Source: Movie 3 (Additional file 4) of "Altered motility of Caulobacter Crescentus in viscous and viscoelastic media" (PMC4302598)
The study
The authors mix young, synchronized swarmer cells of this single-flagellum bacterium into growth medium (PYE) containing either glycerol (viscous) or the polymers PEG/PEO (viscoelastic), and examine their motility. They compare wild type with mutants lacking pili.

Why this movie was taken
It is one of four clips (wild type or Δpilin, in plain PYE or with polymer) made to examine flagellar motor switching. This one shows wild-type strain CB15, which has pili and a motor that can turn both ways, in PYE with 4% PEG 35000 (about 4.65 cP, against 0.98 cP for PYE). No fluorescent marker is described; cells appear as bright spots on a dark background. Methods: 20x phase-contrast objective, sample about 10 µm thick between slide and coverslip, 125 frames per second, about 3 s in total. Single panel; no clock or scale bar visible in the frames shown.

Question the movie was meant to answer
How do wild-type cells move in the polymer medium, and do they reverse their swimming direction, and if so when?

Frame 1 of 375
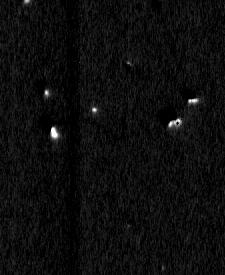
These are newborn Caulobacter crescentus swarmers, each a cell a micron or two long with a single flagellum at one pole and thin pili at that same pole. Other work shows that an ion-driven motor turns the right-handed helical filament: clockwise rotation pushes the body forward with the flagellum behind, and counterclockwise rotation pulls it backward, flagellum leading. A motor switch therefore appears as a reversal of the cell's path, sometimes followed by a flick that reorients the body. The 4% PEG medium raises drag nearly fivefold over PYE, so a motor must work against more load at any given speed. Long polymers might also interact with the pili, perhaps holding or slowing the pole; comparison with the Δpilin strain tests that idea.

At this first instant the population is sparse, with about half a dozen bright bodies and a few faint ones spread well apart, so most cells should swim without touching neighbours. The faint bodies are probably cells at other depths in the 10 µm layer. The two larger objects could be paired, attached or dividing cells, though defocus could also enlarge them. Flagella and pili are not resolved, and one frame cannot tell swimming cells from stuck ones or show motor direction; successive positions must reveal both.

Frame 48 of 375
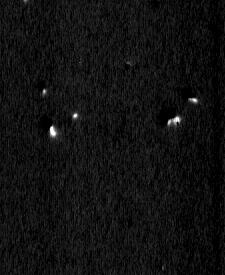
One swarmer, alone between the two groups of brighter bodies, is swimming on an unbroken run: over about 0.38 s it advances roughly three times its own imaged width, curving gently toward the large left-hand body. It does not stop, back up or turn sharply, so its motor most likely kept one rotation sense despite the PEG load. Its last steps are longer, perhaps a modest speed-up, although a change in its tilt out of the focal plane could look the same. Without a resolved flagellum, this could be forward pushing or backward pulling.

The other bright bodies travel much less. Several creep slowly in a similar direction, as gentle flow would carry non-swimming cells, while the paired body stays joined, consistent with attached cells. The faint spots that persist scarcely move, so some may be cells or debris on the glass rather than swimmers at other depths, as I suggested earlier. Whether pili contribute to the other cells' lack of swimming cannot be judged here.

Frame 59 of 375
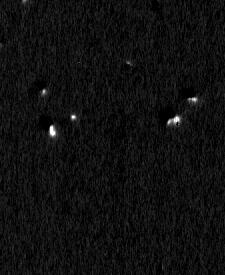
The lone swarmer is still on the same run, but it now covers ground more slowly. In about 0.09 s it advances less than half its imaged width, still toward the large left-hand body, at roughly half its earlier average pace. The speed-up I suggested was therefore not sustained. Its path dips more steeply for a moment, but it does not backtrack or turn sharply, so its motor most likely kept one rotation sense. Slower progress could mean weaker thrust in the PEG medium or a run tilted partly out of the focal plane; over so few frames these cannot be separated.

The upper cell of the right-hand group swings slightly, from a tilted to a more level outline, without swimming away. A cell held at one end could pivot this way under thermal motion or a turning flagellum, but a small roll or focus change could look similar. Its paired neighbour keeps its shape, and the non-swimmers shift only slightly together, still consistent with slow drift.

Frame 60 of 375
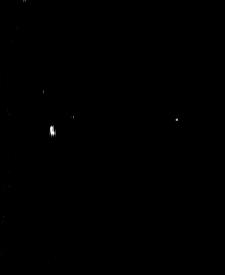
The cells show no biological change over this single frame step of about 8 ms. The lone swarmer, the large left-hand body, the cell above it and the brighter part of the right-hand pair all remain essentially where they were. At its recent pace the swarmer should advance only about a twentieth of its imaged width in this time, too little to measure, so the frame neither confirms continued swimming nor reveals a motor switch.

The upper right-hand cell, the other half of the pair and the faint spot between the groups are no longer detectable, but the whole field dimmed abruptly, so this is a recording or processing change rather than cells leaving, separating or lysing. Known Caulobacter swimming speeds, tens of micrometres per second, would carry a cell well under one body length in 8 ms, so swimming away could not explain the simultaneous losses.

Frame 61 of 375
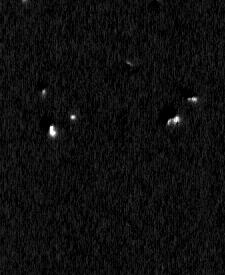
The cells show no biological change over this 8 ms step. All the bodies that were undetectable one frame ago, the upper right-hand cell, the second half of the pair and the faint object between the groups, are back near their earlier places. Their return confirms that the dimming was a recording or processing fault, and that no cell left, separated or lysed. The pair is again two joined lobes and the upper cell keeps its level outline, so both probably remained as they were.

The lone swarmer sits essentially where it was, still short of the large left-hand body. Such a short interval cannot separate a continuing slow run from a pause, and the swarmer shows no measurable step backward that would suggest a motor switch. The dark patches beside the slow bodies, but not beside the swarmer, hint at background subtraction, which could distort the outlines of lingering cells and hide fully stuck ones; apparent tilts or lobes therefore deserve caution.

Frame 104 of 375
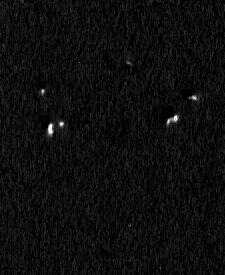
The lone swarmer is still swimming on one run, which settles the doubt over a possible pause: in about 0.34 s it advances roughly two of its imaged widths toward the large left-hand body. That is faster than in the short slow stretch seen last, but only about three-quarters of its opening pace, so its progress is uneven rather than steadily failing. It moves down toward that body while the non-swimmers creep slightly the other way, so flow cannot be carrying it and its flagellum must be supplying thrust. Its path dips and its outline tilts and rounds along the way, probably body wobble as the motor turns the filament and the cell counter-rotates. It never backs up or turns sharply, so I see no sign of a motor switch in the PEG medium.

The swarmer is now about one width from the large body, but apparent proximity does not show contact, as the two may lie at different depths. The right-hand pair remains joined and drifts with the other slow cells, while the faint spot between the groups stays fixed, probably on the glass.

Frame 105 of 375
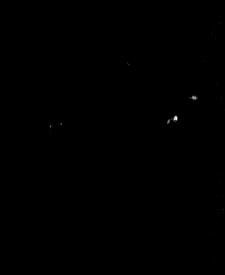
The cells show no biological change over this 8 ms step. The lone swarmer keeps its place about one imaged width from the large left-hand body. Its recent pace would carry it only about a twentieth of its width in this time, so the frame can show neither continued thrust nor a motor switch.

The field has dimmed abruptly again, as it did 45 frames ago, most likely from the same recording or processing fault. The small cell above the large body is undetectable and the large body keeps only a trace of its upper part, but neither has probably left, shrunk or lysed, since the neighbouring swarmer faded in place at the same moment. The right-hand pair keeps both lobes and the cell above it stays level, so these slow cells have not separated or swum off. Whether the swarmer touches, passes or backs away from the large body remains open.

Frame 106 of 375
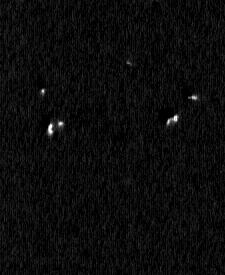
The cells show no biological change over this 8 ms step. The small cell above the large left-hand body and that body's full outline are back in place, confirming that the dimming was another recording or processing fault and that no cell left or lysed. The right-hand pair still has two joined lobes, and its upper neighbour stays level.

The lone swarmer has not measurably moved and remains beside the large body, with a narrow dark gap between them. There is thus no visible contact, although a flagellum or pili too thin to resolve could bridge that gap. One step is too short to tell continued slow swimming from a stall, and nothing here shows a motor switch. The large body's elongated outline is notched on the side facing the swarmer; this could be the curved body typical of *Caulobacter* or two closely apposed cells, but background subtraction could also carve such a notch.

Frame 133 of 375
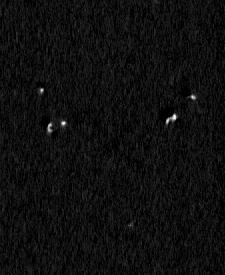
The lone swarmer reverses its swimming direction, most probably because its flagellar motor has switched rotation. It closes on the large left-hand body with ever smaller steps until their outlines nearly meet, about 0.1 s into the interval, then backs off along nearly the same line. The retreat is steady, just over one imaged width in about 0.11 s, and ends farther out than the cell began, so it was not stalled near the body.

Bacteria at this scale have no inertia to bounce with, and a gap that keeps widening while the neighbour stays put argues against drift. Brief recoil of a pilus or compressed PEG is possible, but less likely to drive such a sustained retreat. The cell leaves without a visible U-turn, as expected if the filament changes from pushing to pulling or the reverse; which one cannot be told with the flagellum unresolved. Whether nearness to the body triggered the switch is a guess, as the timing could be chance.

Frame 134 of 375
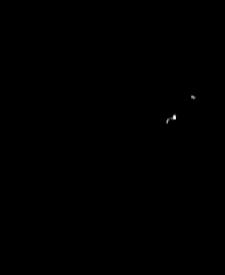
The cells show no detectable biological change over this 8 ms step, and the lone swarmer's retreat simply cannot be followed here. The swarmer, the large left-hand body and the small cell above it all become undetectable at once, while the field dims abruptly as it has repeatedly before, so this is most likely the same recording or processing fault. At its recent backing-off pace the swarmer would cover less than a tenth of its imaged width in one frame, far too little to carry it out of view, and simultaneous lysis or loss of focus in three separate bodies is very unlikely.

The right-hand pair keeps both joined lobes and its upper neighbour stays in place, so neither has separated or swum off. The frame therefore neither supports nor weakens the motor switch inferred in the last note; whether the new run continues away from the large body remains to be seen.

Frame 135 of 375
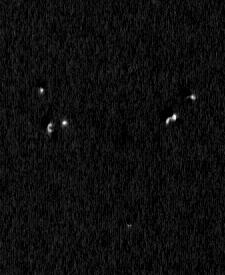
The cells show no detectable biological change over this 8 ms step. The swarmer, the large left-hand body and the small cell above it are all visible again, so none of them lysed or left in the dim frame. The swarmer stands clear of the large body, with a gap of roughly one of its imaged widths. It has not fallen back toward its neighbour, which fits the motor switch inferred earlier and argues mildly against a brief elastic recoil in the PEG medium. One step is too short to show whether it is still swimming away or has paused.

The large body keeps its C-shaped outline, open toward the swarmer, even with the swarmer well separated, so the notch is unlikely to come from the swarmer pressing on it. A curved cell or two apposed cells remain possible, as does background subtraction. The right-hand pair remains joined.

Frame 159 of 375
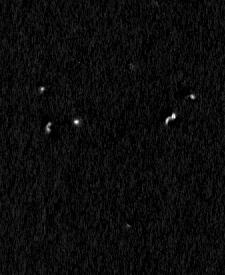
The lone swarmer is swimming a sustained new run away from the large left-hand body, which strengthens the case that its motor switched rotation. It covers about two imaged widths in 0.19 s on a nearly straight path, while the large body creeps slightly the opposite way, so flow is not carrying it. With the earlier retreat, it has now backed off more than three widths in about 0.3 s. Recoil of a pilus or compressed PEG should die away quickly over a short distance, so it no longer explains this movement well.

The new run is at least as fast as the slow approach, though its last steps are perhaps a quarter shorter; weaker thrust or a tilt out of the focal plane could cause that. No flick has reoriented the cell. Other work links flicks in *Caulobacter* to backward-to-forward switches, so this was possibly a change from pushing to pulling. The right-hand pair stays joined, and no other cell starts swimming.

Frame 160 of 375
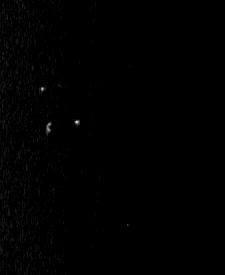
The cells show no detectable biological change over this 8 ms step. The lone swarmer remains well clear of the large left-hand body, having neither fallen back toward it nor turned. On its recent run it would advance less than a tenth of its imaged width per frame, so this step cannot show whether the motor is still driving it or has switched again.

The right-hand pair and its upper neighbour become undetectable together, but the background on that side goes dark with them while the left-hand cells merely dim in place. This is most likely the same recording fault, now affecting one side more, rather than separation, lysis or departure. A very faint speck appears beside the small cell above the large body; it could be a cell coming into focus, but a single faulty frame cannot distinguish that from noise.

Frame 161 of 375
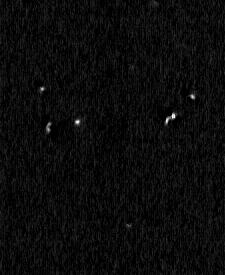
The cells show no detectable biological change over this 8 ms step. The right-hand pair and its upper neighbour are visible again, so they neither separated, lysed nor swam off in the faulty frame. The pair's two lobes are still joined by a narrow bridge, as expected for attached or dividing cells, though this contrast cannot tell which.

The lone swarmer holds its position well clear of the large left-hand body, with no measurable return or turn. One step is too short to show whether its motor is still driving the new run in the PEG medium, but nothing contradicts the earlier reversal.

The faint speck beside the small cell above the large body is gone, so it was most likely noise rather than a cell coming into focus. The faint objects between the groups and lower in the field stay put, consistent with cells or debris on the glass.

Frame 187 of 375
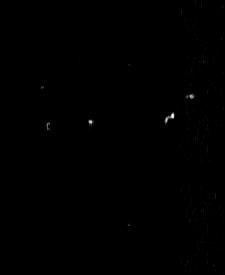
The lone swarmer keeps swimming on the run that began with its reversal, so its motor has most likely held the new rotation sense for over half a second in the PEG medium. It travels about two more imaged widths away from the large left-hand body in about 0.21 s, in nearly even steps and with only a slight bow in its path. The late slowing I noted earlier therefore did not develop into a stall. This pace exceeds that of the slow approach, so the polymer does not hold the cell to that lower speed. Nearness to the large body or a tilted path might have slowed the approach, but that is a guess. No flick or second reversal appears.

The upper right-hand cell shows a persistent faint extension on one side, probably a small pivot or a closely apposed partner, though background subtraction could exaggerate it. The joined pair and other slow cells only creep. The thinner outlines at the end come with another abrupt dimming and do not indicate cell shrinkage.

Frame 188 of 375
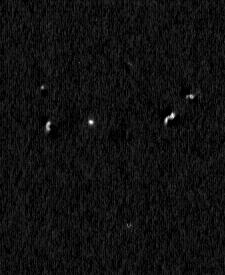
The cells show no detectable biological change over this 8 ms step. The large left-hand body and the small cell above it regain their fuller outlines, so their thinning was part of the recording fault and neither cell shrank or lysed. The large body's curve, open toward the swarmer, survives the recovery, which still fits a bent *Caulobacter* cell or two apposed cells.

The lone swarmer stays well clear of that body, and any shift is within the small step its recent run predicts. The frame is therefore compatible with continued swimming, but cannot show whether the motor is still turning in the same sense. Its compact, round outline gives no hint of which pole leads.

The upper right-hand cell keeps its faint side extension in both the dim and the recovered frame, so dimming alone did not create it; a pivoted cell or a close partner remains possible. The right-hand pair is still joined.

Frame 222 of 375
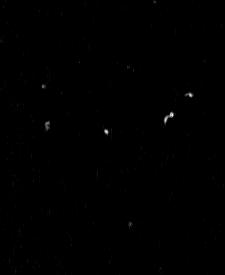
The lone swarmer is still swimming on its post-reversal run, so its motor has probably held the new rotation sense for about 0.8 s in the PEG medium. It advances between two and three imaged widths in 0.27 s, in nearly even steps that shorten only slightly at the end, with no stop, backtracking or flick.

The path now bends gently by roughly 20 degrees and passes toward the space below the joined pair. Such gradual steering does not require a motor switch: rotational Brownian motion could produce it, as could torque from swimming close to the glass, which curves the tracks of other flagellated bacteria. The body ends elongated roughly along its heading, as expected for a rod propelled along its axis, but still without revealing which pole carries the flagellum.

The upper right-hand cell has lost its faint extension on the outer side, which makes a permanently attached partner there less likely. The pair remains joined, and the other slow bodies barely creep.

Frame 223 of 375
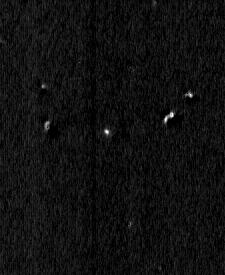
The cells show no detectable biological change over this 8 ms step. The lone swarmer shifts by only a small fraction of its imaged width, about what its recent run predicts, so the frame fits continued swimming but cannot show motor direction or a new switch.

The field brightens and becomes grainy, and that brighter background exposes dark patches on the lower or lower-right side of the slow bodies in both groups, but not beside the swarmer. If these patches mark where the bodies lingered earlier, as background subtraction would leave them, the slow cells have drifted together up and to the left. The swarmer's rightward run goes against that drift, supporting propulsion by its own flagellum.

The large left-hand body's lower end now looks almost closed into a loop. A cell would hardly rebend that much in 8 ms, so I gave its C-shaped outline too much weight as evidence for a curved cell. The right-hand pair remains joined.

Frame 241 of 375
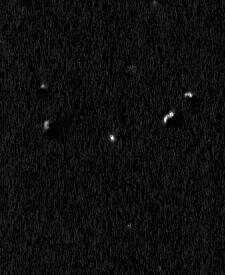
The lone swarmer keeps swimming on its post-reversal run, so its motor has probably held the new rotation sense for about one second in the PEG medium. It advances a little over one imaged width in 0.14 s, close to its earlier pace, with one shorter step but no backtracking. It moves directly against the slow creep of the other bodies, so its flagellum is still supplying thrust.

The heading has steepened to about 45 degrees downward and now leads well below the joined pair. The bend continues in the same sense and builds gradually, so it is not a flick. That persistence slightly favours steady torque near the glass, or from an off-axis flagellum, over random rotational Brownian motion, though one short arc cannot decide. The outline tilts roughly along the new heading, so the body axis has turned with the path.

The large left-hand body looks C-shaped again, so its looped appearance was transient and not a lasting shape change. The pair remains joined.

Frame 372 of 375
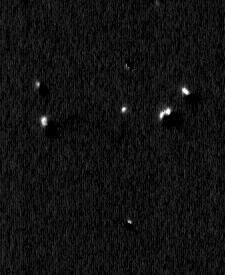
The lone swarmer changes direction abruptly twice during this interval, probably by switching its motor. It is the same cell throughout, never lost from view. It first continues steeply down for about 0.14 s, slowing, and nearly stops about 2.06 s into the clip. It then backs upward, almost opposite to its previous heading, while its body tilts over and its path swings round to point toward the space below the joined pair. After only about 0.25 s it stalls again, at about 2.3 s, and leaves almost at a right angle, swimming upward for roughly 0.6 s, slowly at first and then as fast as on its earlier long run. In its last steps this upward path starts to bend toward the pair.

Both turns happen with no visible neighbour close by, so nearness to another cell is not needed. In other work near-complete reversals go with push-to-pull switches and near-right-angle flicks with pull-to-push switches [PMC7568532], but these turns do not fit that alternation neatly, perhaps because tilt or the glass distorts them. Stalls without a switch also remain possible.

The pair stays joined and keeps creeping with the other slow bodies, while its upper neighbour turns from level to oblique, probably pivoting.

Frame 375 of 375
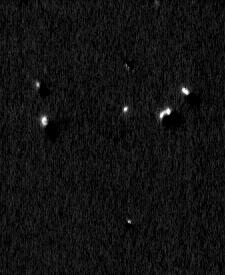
The lone swarmer is still under power as the movie ends, swimming toward the right-hand pair. In about 24 ms it advances roughly a quarter of its imaged width in small steps all in the same direction, about as fast as its quickest earlier stretches, while the pair, its upper neighbour and the large left-hand body stay put. Flow therefore cannot be carrying it, and its flagellum is most likely supplying thrust against the PEG load.

Its nearly level heading completes the bend that began at the end of the upward run. The cell swings through most of a right angle within less than 0.1 s, yet without the near-stop that marked its three earlier turns, so a motor switch is not required here. A sharp turn near the glass, or a body that is tilting out of the focal plane, would look the same.

The clip thus shows a piliated cell in PEG making one clean reversal and two further abrupt turns, without revealing whether pili or polymer influenced any of them.

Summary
A Caulobacter swarmer swims with one flagellum, so it can back up by switching its motor's rotation, as other work shows. The only cell visibly swimming here ran unevenly toward a larger neighbour, and at about 0.93 s it reversed along nearly the same line, most probably through a motor switch. It then swam away for about 1.1 s, first nearly straight and then bending steadily until it headed steeply past the joined pair. At about 2.06 s it nearly stopped and backed upward, its path swinging round within 0.15 s. At about 2.3 s it stalled again and left almost at a right angle, running upward for about 0.6 s. It then bent toward the pair without stopping and was still swimming at the end, 3.0 s.

The thrust came from the cell itself: it moved about ten times faster than the slow creep of the other bodies, and often against it. Those four bodies showed no swimming, and the pair stayed joined throughout. Flagella and pili were never resolved, so pushing and pulling are inferred at most.

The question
A wild-type cell can swim in 4% PEG, with runs lasting from about 0.25 s to over a second, and it can reverse. Between frames 106 and 133 the swarmer closes on the large body and then backs away, far beyond simple recoil by frame 188. Two more abrupt turns follow, near frames 259 and 291, each with a near-stop; motor switches are the likely cause, but their type is uncertain. A wild-type cell in the plain-PYE clip also reverses, so PEG is not what makes cells turn back. That cell swam roughly two and a half times faster, as expected with less drag, assuming equal magnification. Δpilin cells in PEG moved at similar speeds to this one and also turned back.

One swimmer with two or three switches gives no switching rate. Whether PEG or pili affect the timing needs many more tracks.

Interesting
1. The swarmer travelled about 1.5 times faster after its first reversal than before it (frames 135–188 against 1–104). Unequal thrust when pushing and pulling could do this, but its pace also varied about twofold within single runs, so tilt or the glass may explain it as well. Confidence is low: one cell. Three-dimensional tracking of many reversals with a labelled flagellum would test it.

2. The first reversal came when the swarmer was almost at its neighbour. Contact or higher load might promote switching, but its two later turns happened in open medium, so chance is the better guess. Comparing reversal rates near inert beads with rates in open medium, including in chemotaxis mutants, would test it.

3. The four non-swimming bodies drifted together by similar distances over 3 s, while the faint spots moved less. They are therefore probably suspended and carried by flow, which weakens my earlier idea that they are attached to the glass. Confidence is moderate that they drift, low about why they do not swim: lost flagella, paused motors, or division stage in the pair. Flagellar staining, viability dye and higher magnification would distinguish these.

